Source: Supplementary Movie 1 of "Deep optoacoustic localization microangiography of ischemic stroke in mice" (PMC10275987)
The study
The authors make roughly 5 µm dichloromethane droplets loaded with the near-infrared dye IR-780, inject them into the bloodstream of anaesthetised mice and image the brain in 3D, without opening scalp or skull. Nanosecond laser pulses (780 nm) make absorbers emit ultrasound, which a spherical detector array records, 100 volumes per second.

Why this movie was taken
It belongs to the basic description of the method, probably in a healthy female athymic nude mouse. One panel gives a 3D rendering of the brain region, apparently from above. Orange is the optoacoustic image, mainly haemoglobin in blood vessels. Overlaid is the differential (background-subtracted) image, filtered to remove static signal; the legend calls it green, but it looks blue in the frames. The legend says the injection time is indicated. In the methods, a 100 µl bolus is given intravenously 30 s into acquisition. Scale bar 3 mm; no clock is visible in the first and last frames, and playback speed is not stated.

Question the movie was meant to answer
What, if anything, does the differential signal show over time, and where does it lie relative to the vessels?

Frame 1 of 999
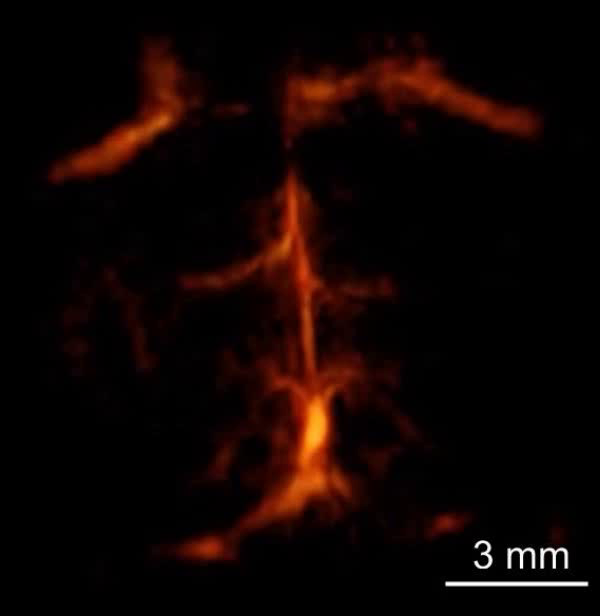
The blood vessels of a living mouse brain are at rest here, seen through intact scalp and skull by the light their own haemoglobin absorbs. Arteries feed the cortex, blood crosses capillary beds too fine to resolve in this image, and veins collect it into the dural sinuses. The large venous channels probably dominate, as expected from their blood volume and deoxygenated haemoglobin, which absorbs more than oxyhaemoglobin at 780 nm. The midline line looks like one vessel, perhaps the superior sagittal sinus, but the rendering superimposes depths, so deeper midline arteries or veins may lie behind it. It seems to run into a strongly absorbing segment, probably near the confluence of sinuses, from which a transverse sinus appears to diverge. If that end is caudal, the oblique vessels at the opposite end are probably rostral veins near the olfactory bulbs and orbits.

Flow itself is invisible, because densely packed red cells give a nearly constant signal that the background subtraction removes. The experiment will add sparse, strongly absorbing IR-780 droplets, about as wide as a mouse red cell, which blood should carry as separate moving sources. No differential signal is evident yet, consistent with blood before the bolus arrives, though one frame cannot establish the injection time.

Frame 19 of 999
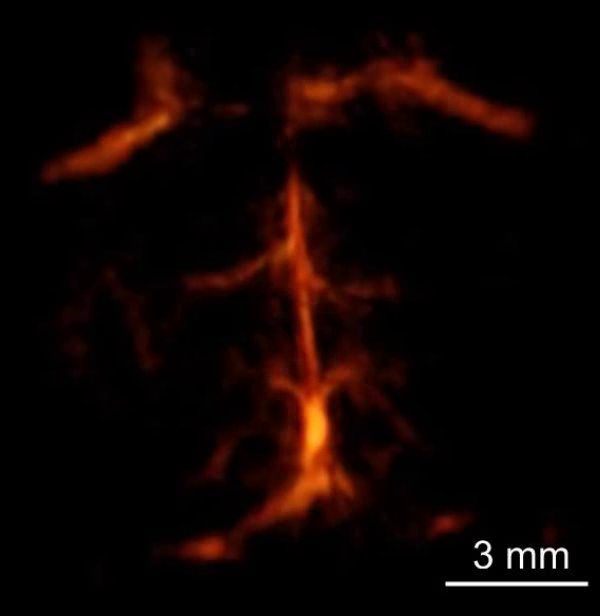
The cerebral circulation stays at its pre-contrast baseline: no differential signal appears in or beside any vessel, so there is still no sign of IR-780 droplets in the blood. Blood is presumably flowing throughout, but haemoglobin alone does not reveal it here. The vessel image keeps the same brightness and layout apart from the turning view, as a fixed reference image would, so it cannot report changes in blood volume, oxygenation or flow.

The small sideways shifts are best explained by a slowly turning 3D view, because the rostral vessels and the cortical branches move smoothly in opposite directions while keeping their form. This parallax suggests that the rostral vessels lie at a different depth from the midline vessels, which fits with their draining a separate region such as the orbit or nose, though their identity remains a guess.

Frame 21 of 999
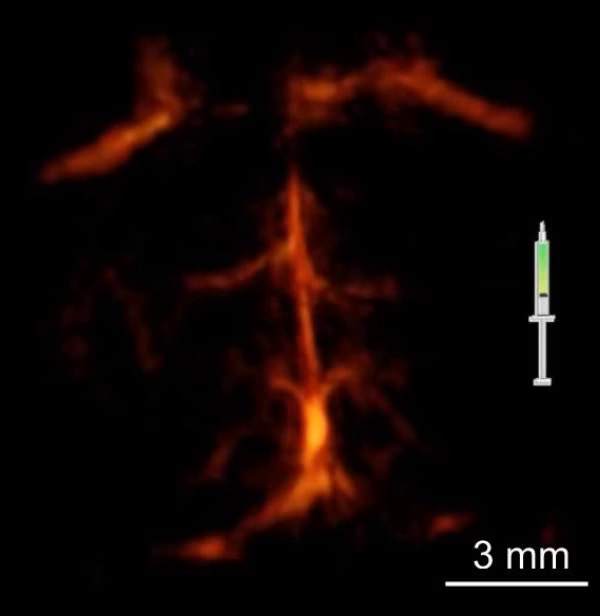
The mouse now receives its intravenous bolus of IR-780 droplets, according to the syringe marker that the authors add at this point, but the brain vessels do not yet register it. No differential signal appears along the midline vessels, their side branches or the rostral vessels. This supports reading the earlier frames as pre-contrast baseline.

A lag is expected from the anatomy. Blood from a peripheral vein, probably in the tail, must pass through the right heart, the lung capillaries and the left heart before the carotid and vertebral arteries carry it to the brain. Droplets about 5 µm wide have to squeeze through the lung capillaries, so some may be delayed or held there. The unknown playback speed prevents timing this passage here. The unchanged haemoglobin image gives no information about how the injected volume affects cerebral blood content, because it behaves as a fixed reference.

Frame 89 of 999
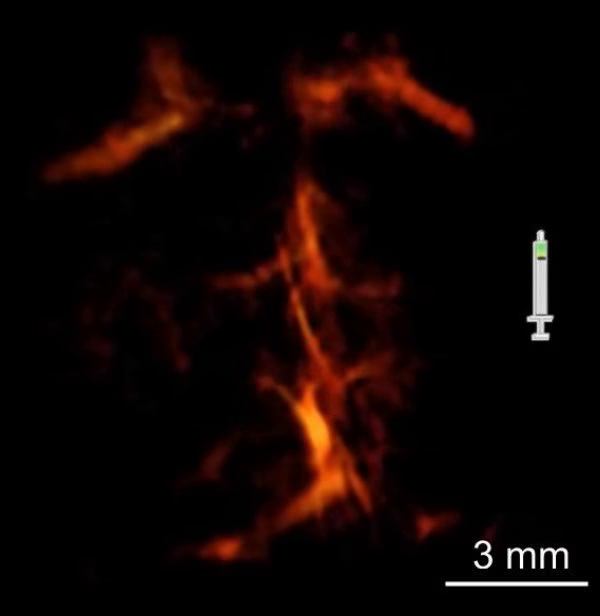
The bolus is now almost fully delivered according to the syringe marker, but the brain vessels still show no differential signal. Either the IR-780 droplets have not yet completed the passage through heart and lungs, or too few have reached the brain to detect. The marker is an added graphic, so it does not measure delivery or transit time. The haemoglobin image changes only with the viewing angle and so says nothing about whether the injection has altered cerebral blood content.

The turning view does clarify the vascular anatomy. The midline, which looked like one vessel, separates into a rostral segment, a slender middle vessel and the strongly absorbing caudal segment, with a thin vessel passing beside the last. These vessels must lie at different depths, so the apparent midline vessel is partly an overlap, and its direct entry into the bright segment is not established. Probably a superficial venous channel overlies deeper midline vessels, which could include drainage such as the great cerebral vein or straight sinus, or a midline artery. Which segment is which remains uncertain.

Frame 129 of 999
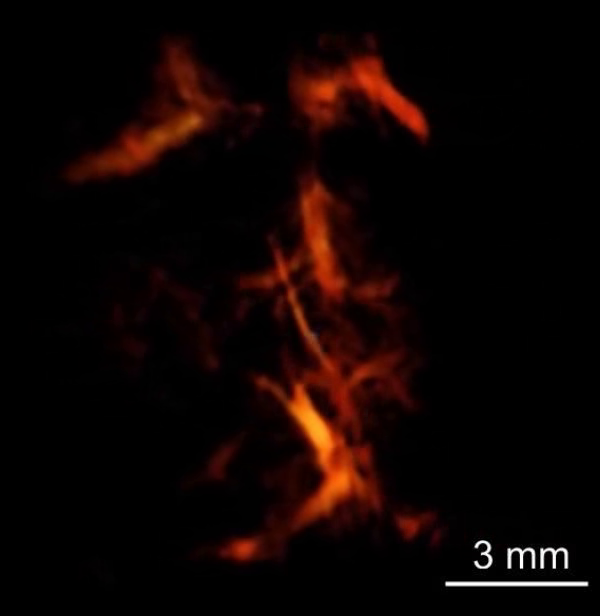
The first IR-780 droplet, or a small cluster of them, has probably reached the cerebral circulation. A faint point of differential signal appears on the slender midline vessel, after the syringe marker has emptied and gone. A compact source on a vessel is what a strongly absorbing droplet carried in blood should give, whereas dissolved dye would probably brighten a whole vessel segment. The point appears only in this last view, so its movement is unproven and a noise peak remains possible, although no comparable point occurs in any earlier view.

The matched side projection of the same recording places the point at the depth of the slender vessel, on the midline, so a vessel merely overlying it is less likely. Whether this vessel is a midline artery or a vein cannot be told from one point: an artery would receive droplets straight from the heart, a vein only after they had crossed the brain's capillaries. The slender vessel now stands clearly apart from the rostral segment, supporting separate depths.

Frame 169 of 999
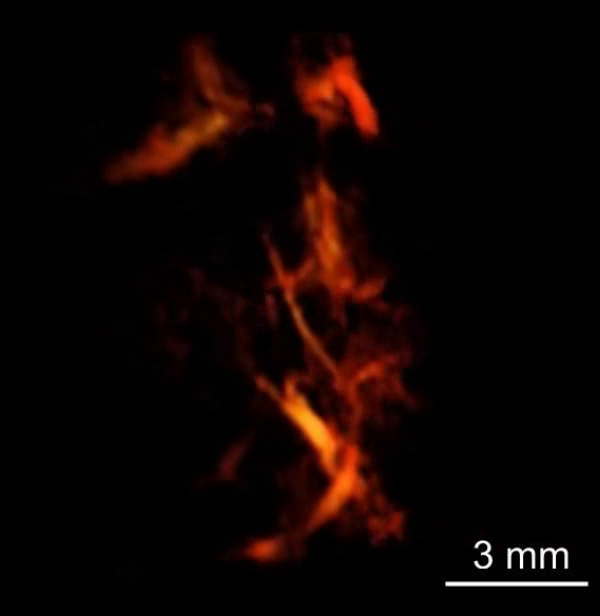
The first IR-780 droplets are passing through the brain one at a time, with long empty spells between them, so no steady stream has begun. The point on the slender vessel is gone in the next view; a fainter one then appears on the same vessel about 0.9 mm nearer its caudal, more superficial end and also clears. That order would suit caudal flow, but two droplets would look the same. Later in the interval two faint points appear briefly and together: one near the crossing of the side branch and the slender vessel, the other in the lateral hemisphere beside the thin outer vessel. They are far too distant from each other to be one droplet. By the end no signal remains.

Repeated faint points on vessels make a droplet more likely than noise, though each lasts only a view or two. A droplet lodged in place could also fade, because the filter removes static signal. No vessel brightens along its length, so there is no sign of a wave of freely dissolved dye.

The rostral midline segment now resolves into at least two nearly parallel strands, probably neighbouring vessels that overlapped before, perhaps a paired drainage or artery-vein arrangement.

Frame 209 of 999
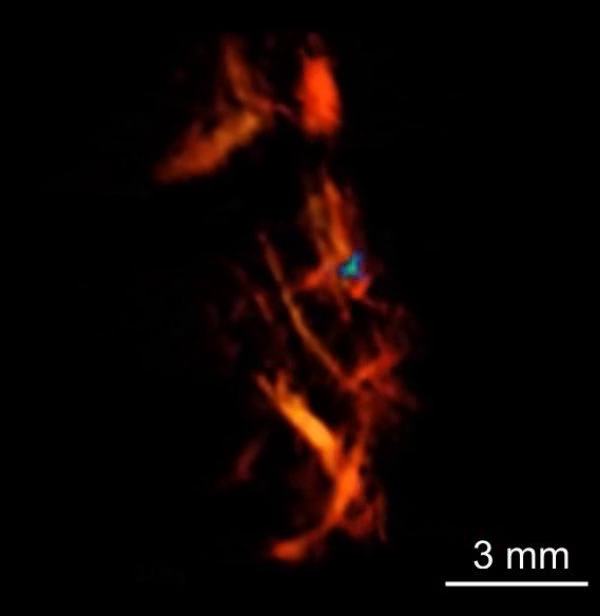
IR-780 droplets are now very probably being carried into the cortical circulation, because one strong source can be followed over successive views. It appears at the midline beside the slender vessel, near the side-branch crossing, then moves toward the rostral segment and ends at that segment's caudal end as the strongest, lobed signal so far. Matched fixed-view projections of the same recording show the path in three dimensions: about 1.9 mm in all, rising some 1.1 mm from the depth of the brain toward its convex surface and then turning sideways over the cortex. Blood leaving a deep midline artery for a surface branch would carry a droplet this way; a vein draining the cortex would run in the opposite sense. It spans roughly half a millimetre, far wider than a 5 µm droplet, so imaging blur or several droplets together must account for its size.

Earlier, a weaker source appeared for two views near the same midline site, which suggests a shared route. A second, faint source seen in projection between the slender vessel and rostral segment really lies over the lateral cortex of one hemisphere, so it was a separate droplet. No vessel brightens along its length, as dissolved dye would be expected to do.

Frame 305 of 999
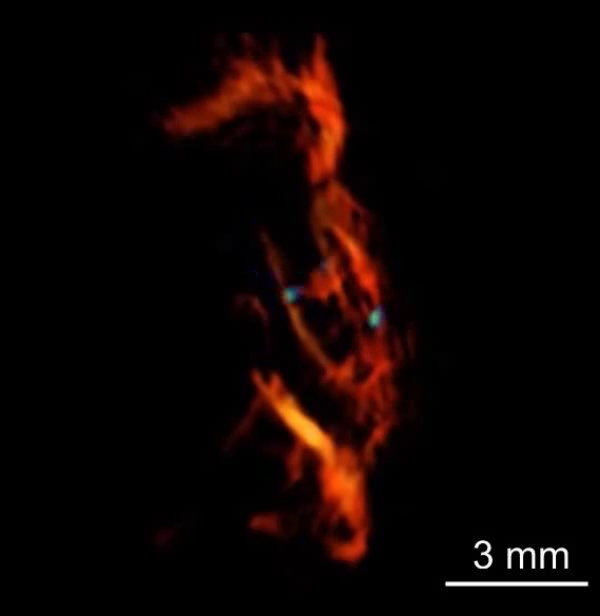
Arterial blood is probably delivering IR-780 droplets to the cortex, because several can now be followed outward from the midline. The earlier source continues sideways over the cortex, then turns deeper and fades. The main event is a very bright source that appears above the slender vessel and passes, within a few views, to a place about 1.5 mm lateral in the hemisphere of the thin outer vessel. There it slows and sinks some 0.75 mm into the brain while dimming. Penetrating arterioles leave the surface arteries and enter the cortex at right angles (PMC6026131), so this path from midline to surface to depth fits arterial supply. A burst of other sources accompanies it, then a quiet spell.

Toward the end two strong, compact sources sit about 1.8 mm apart in projection, with a fainter third. One climbs from the midline; the other reuses the same lateral cortical route as the bright droplet. Repeated use of one route makes noise very unlikely.

As the view turns, a dark gap separates the slender vessel from a curved outer network, probably the cortical surface. The slender vessel is therefore deep, and the droplets suggest an artery, perhaps the azygos anterior cerebral artery, one of the main arteries of the mouse brain (PMC9048085), rather than the superior sagittal sinus.

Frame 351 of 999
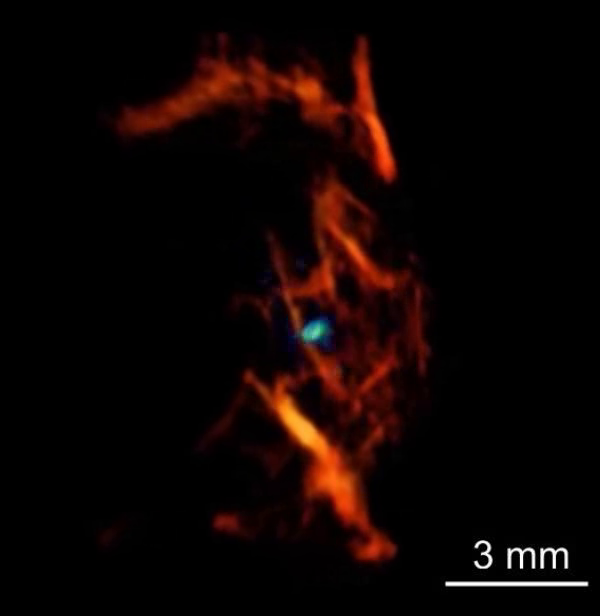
The mouse brain is receiving IR-780 droplets in intermittent arrivals rather than as a steady stream. The earlier pair of sources cleared and the network briefly showed none. Several weak and strong sources then followed, ending with one of the brightest so far. In projection it lies beside the slender vessel, but the matched fixed projections place it near the cortical surface about 1.3 mm lateral of the midline, in the hemisphere opposite the thin outer vessel. It arrived there from nearer the midline over the last two views. A strong source stood within about 0.2 mm of this place earlier, stayed for a few views while sinking into the cortex, and vanished. Successive droplets are therefore probably reaching the same penetrating arteriole by one surface artery, which haemoglobin contrast does not resolve.

Over the hemisphere of the thin outer vessel, two droplets in turn end near the outer end of the oblique rostral strand, the second also moving deeper. The thick caudal segment shows none. If it is a vein, few droplets may yet have crossed the capillaries to reach it, though filtering or strong haemoglobin signal could also hide them.

As the view turns, a gap opens between the far rostral vessels and the brain network, so their apparent continuity was partly overlap, consistent with a separate drainage.

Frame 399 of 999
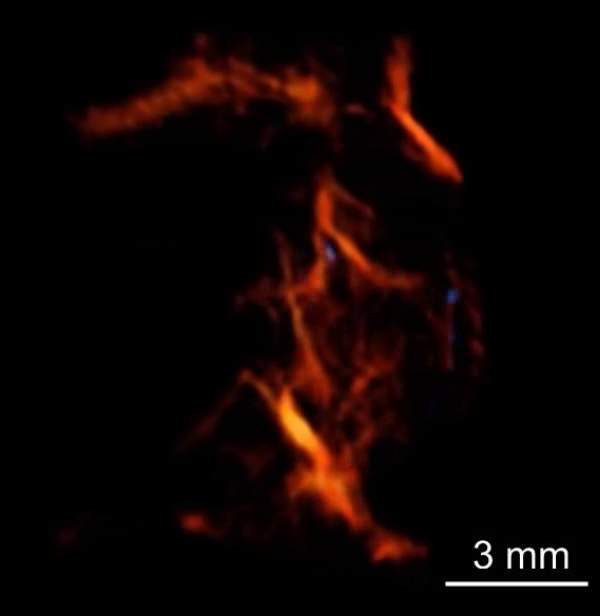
The brain is still receiving IR-780 droplets in bursts, but these now reach more vascular territories at once. The bright source in the opposite hemisphere moves about half a millimetre farther out, sinks and clears early, as a droplet entering the cortex would. Only a few sources appeared before the network fell silent, then up to eight lit up together along the slender vessel, the side-branch junction, the caudolateral network and the outer edge, before thinning again. Many small, separate sources fit individual droplets spread by branching flow better than a front of dissolved dye.

The thin outer vessel now reveals its flow direction. One source runs caudally along it and bends toward the midline over four successive views, about 1.5 mm in all, then fades. Blood there probably flows caudally in a surface branch of the middle cerebral artery. A source that then appears at the vessel's rostral end is best read as the next arrival. Near the slender vessel's caudal end, another droplet rises to the surface, turns laterally and clears.

Droplets reuse routes: the rostral fork lit up twice within about 0.2 mm, with gaps between. The turning view separates the thin outer vessel further from the slender one, supporting different depths. The thick caudal segment still shows no droplets.

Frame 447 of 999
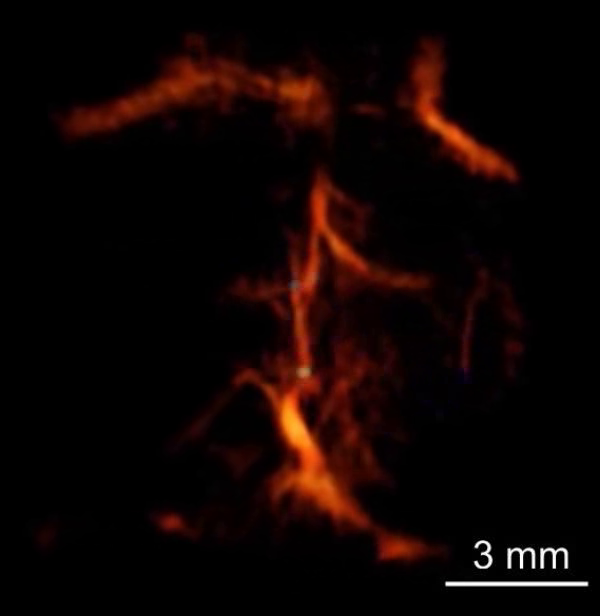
The brain now receives IR-780 droplets more frequently: sources are present at every moment, with none of the silent spells seen earlier. Bright sources appear repeatedly between the slender vessel and the outer network, where haemoglobin shows little or no resolved vessel. Several of these move away from the midline over the cortical surface, including successive droplets on one route that runs laterally and caudally from the slender vessel's caudal end. Others slow and dim about 1.5 mm out. Surface arteries too small for blood contrast are probably feeding the cortex there, and each droplet stands out because its dye absorbs strongly.

The slender vessel's caudal end lights up with a strong cluster, clears, then lights again within about 0.2 mm, probably as successive droplets use one route. On the thin outer vessel two further droplets run caudally, one bending medially as the earlier one did and the other continuing about 0.9 mm along the vessel. This agrees with caudal flow. The elongated source seen there is what confinement by a vessel would produce.

The slender and rostral vessels now seem continuous, but the turning view can explain this. The thick caudal segment still shows no clear droplet.

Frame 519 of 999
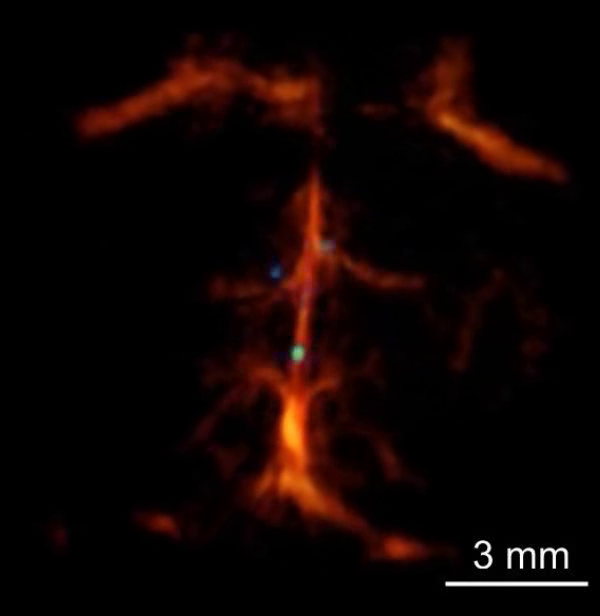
The brain still receives IR-780 droplets, but delivery stays uneven: after a near-silent lull, droplets return along the midline, at the side-branch fork and near the outer vessel. The higher rate in my last note was therefore not sustained.

A very bright source near the side-branch junction can be followed through depth. Over about six views it climbs some 1.6 mm from the level of the slender vessel to the cortical surface and then moves slightly sideways, repeating the first droplet's route. It is therefore probably rising in an arterial branch. The similarly bright source that appears later, about 1.8 mm more caudally on the slender vessel, must be another droplet, so this pair gives no evidence of flow along that vessel.

At the rostral cortex a different pattern appears: a source moves about 1.1 mm medially and rostrally toward the midline over three views, as in a cortical vein draining inward. Beside the outer vessel another runs caudally, as before.

The fork lights up twice at nearly the same place, with a gap between, so successive droplets probably share that route. As the view turns, paired branches flank the thick segment's rostral end, consistent with bilateral drainage into a midline vein, though overlap could produce this. The segment still shows no clear droplet.

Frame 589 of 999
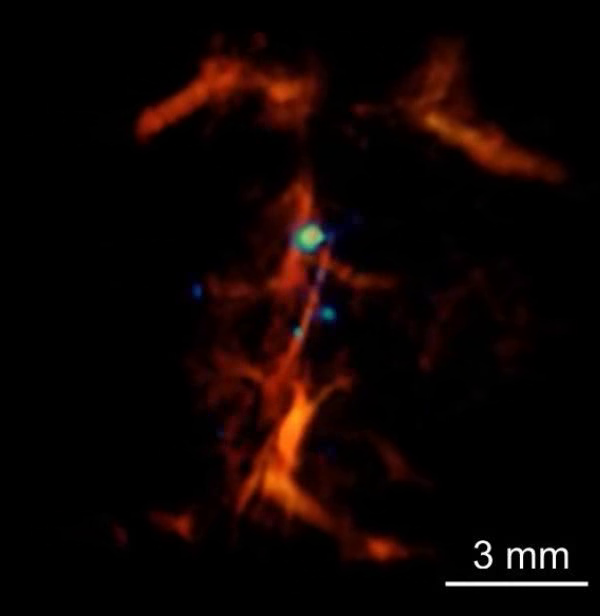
IR-780 droplets keep reaching the brain in bursts. After a nearly silent moment, about ten sources appear together around the slender vessel and lateral to it; few remain before the next group. Its brightest member overlaps the rostral segment, but the matched fixed projections place it about 0.7 mm to one side, moving outward over the rostral cortex. It spans about 0.6 mm, so it is probably a droplet cluster or an unusually large dye load, enlarged by imaging blur.

The clearest evidence is at the slender vessel's caudal end. Several droplets in turn leave it and run laterally over the caudal cortex in the hemisphere of the thin outer vessel. Two of them stop about 1.3 to 1.5 mm out and sink, one by some 0.9 mm, dimming as they go. This again fits a surface artery feeding penetrating arterioles. In projection these sources seem to sit beside or at the rostral tip of the thick segment, but they lie more than a millimetre above it, so the segment itself still shows no droplet.

As the view turns, the slender vessel passes to one side of the thick segment, and only one of the flanking branches stays attached to it. I therefore withdraw my suggestion of paired drainage into it: the symmetry was at least partly overlap. The slender vessel also separates again from the rostral segment.

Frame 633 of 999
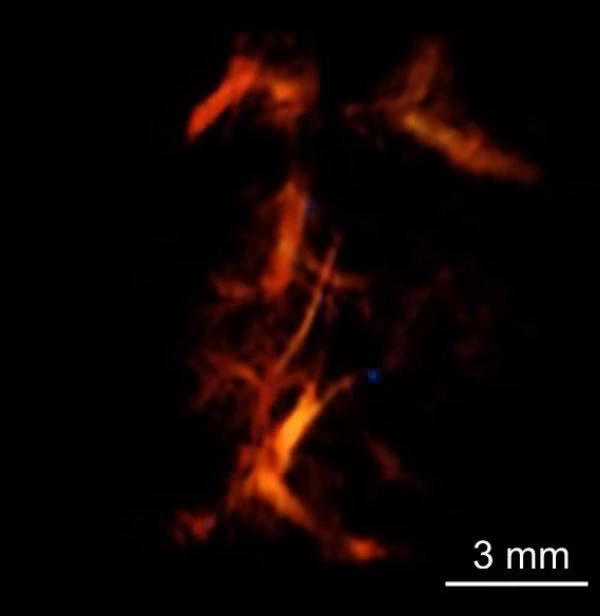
The brain is now in a lull of IR-780 droplet arrivals. The bright source over the rostral cortex does not simply clear: it moves outward for two more views, then sinks about 0.5 mm and dims, as a droplet entering a penetrating arteriole would. In the opposite hemisphere another strong source runs laterally and rostrally over the surface for about 1.3 mm and then also turns deeper. After this only a few weaker sources follow, leaving one faint lateral point and a trace beside the rostral segment. The fixed haemoglobin image cannot show whether perfusion changes, so sparse droplet delivery is the simplest explanation rather than a proven one.

The slender vessel still carries droplets: a faint source reappears within about 0.2 mm of its earlier place while a stronger one lies some 0.5 mm more rostral, probably two droplets sharing a route. Laterally, a source runs caudally along the thin outer vessel and then bends medially over the cortex, so that in projection it nears the tip of the thick segment's side branch. It lies well above that branch, so it does not report drainage into it.

The slender vessel now extends past the side branches in a clear crossing, so what I called their junction may be partly overlap. Caudally, it approaches the thick segment across an open gap, so a connection between them is not established.

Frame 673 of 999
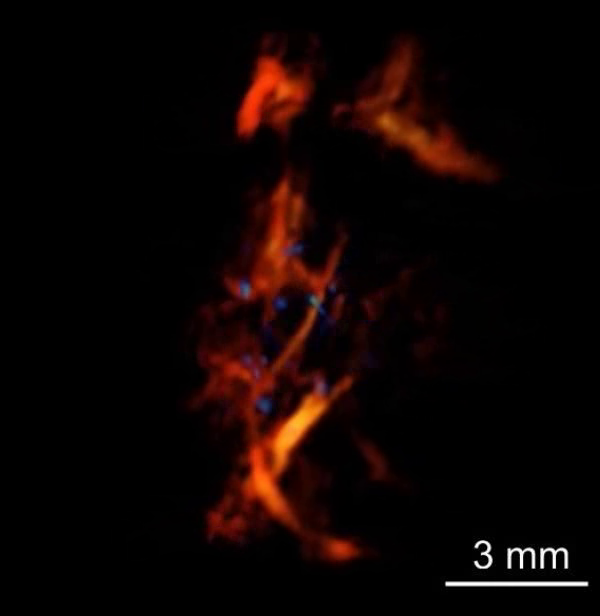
The brain comes out of its lull and receives a broad burst of IR-780 droplets. Usually two to four sources are visible at a time until the end, when about ten spread across the rostral segment, slender vessel and lateral networks. Such scattered points again fit droplets dispersed by branching flow. Those that seem to reach the tip of the thick segment lie above it in depth, on the surface route from the thin outer vessel.

The rostral routes are used repeatedly. Lateral to the rostral segment, in the hemisphere opposite the thin outer vessel, a source steps about 0.5 mm rostrally and outward and then deeper over three views, more than the turning explains, and a second follows the same path within ten frames. This favours outward arterial flow in a vessel that haemoglobin does not resolve. On the other side a source runs about 1.2 mm outward and rostrally before slowing. Between the rostral segment and slender vessel one site lights, dims and brightens, probably as successive droplets climb toward the surface there; a bright source about 0.8 mm more caudally need not be the same droplet.

As the view turns, the curved transverse channel crosses the thick segment and seems to continue into the thin vessel beside it. The impression that it branches from the thick segment may therefore have been overlap.

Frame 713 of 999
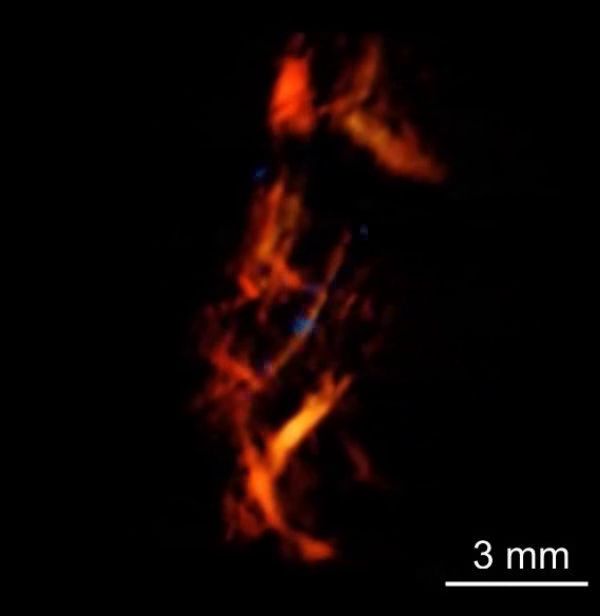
The burst of IR-780 droplets peaks, with the largest and most numerous signals of the movie so far, then gives way to another lull. About twenty sources are present at once. The brightest, lobed mass seems to lie between the rostral segment and slender vessel, but it is two or more droplets leaving the midline and crossing the lateral cortex in the hemisphere of the thin outer vessel; it moves outward, turns rostrally and fades. The slender vessel also gains faint differential signal along part of its length. Free dye could do this, but the signal is brief and a weak haze lies outside vessels too, so slight motion or spread from the bright sources is likelier.

Three routes can be followed as the burst passes. In the opposite hemisphere an elongated source runs about 1.3 mm rostrally and outward over four views, confirming the outward direction of my last note. In the hemisphere of the thin outer vessel, a source that appears to step past the thick segment instead travels laterally and caudally over the cortex from the slender vessel's end, then sinks. On the side branch opposite the outer vessel, a source moves medially toward the rostral segment, which suits a cortical vein draining inward. Outward arterial flow and inward venous flow are thus visible together. Sources then nearly vanish before a diffuse one returns on the slender vessel.

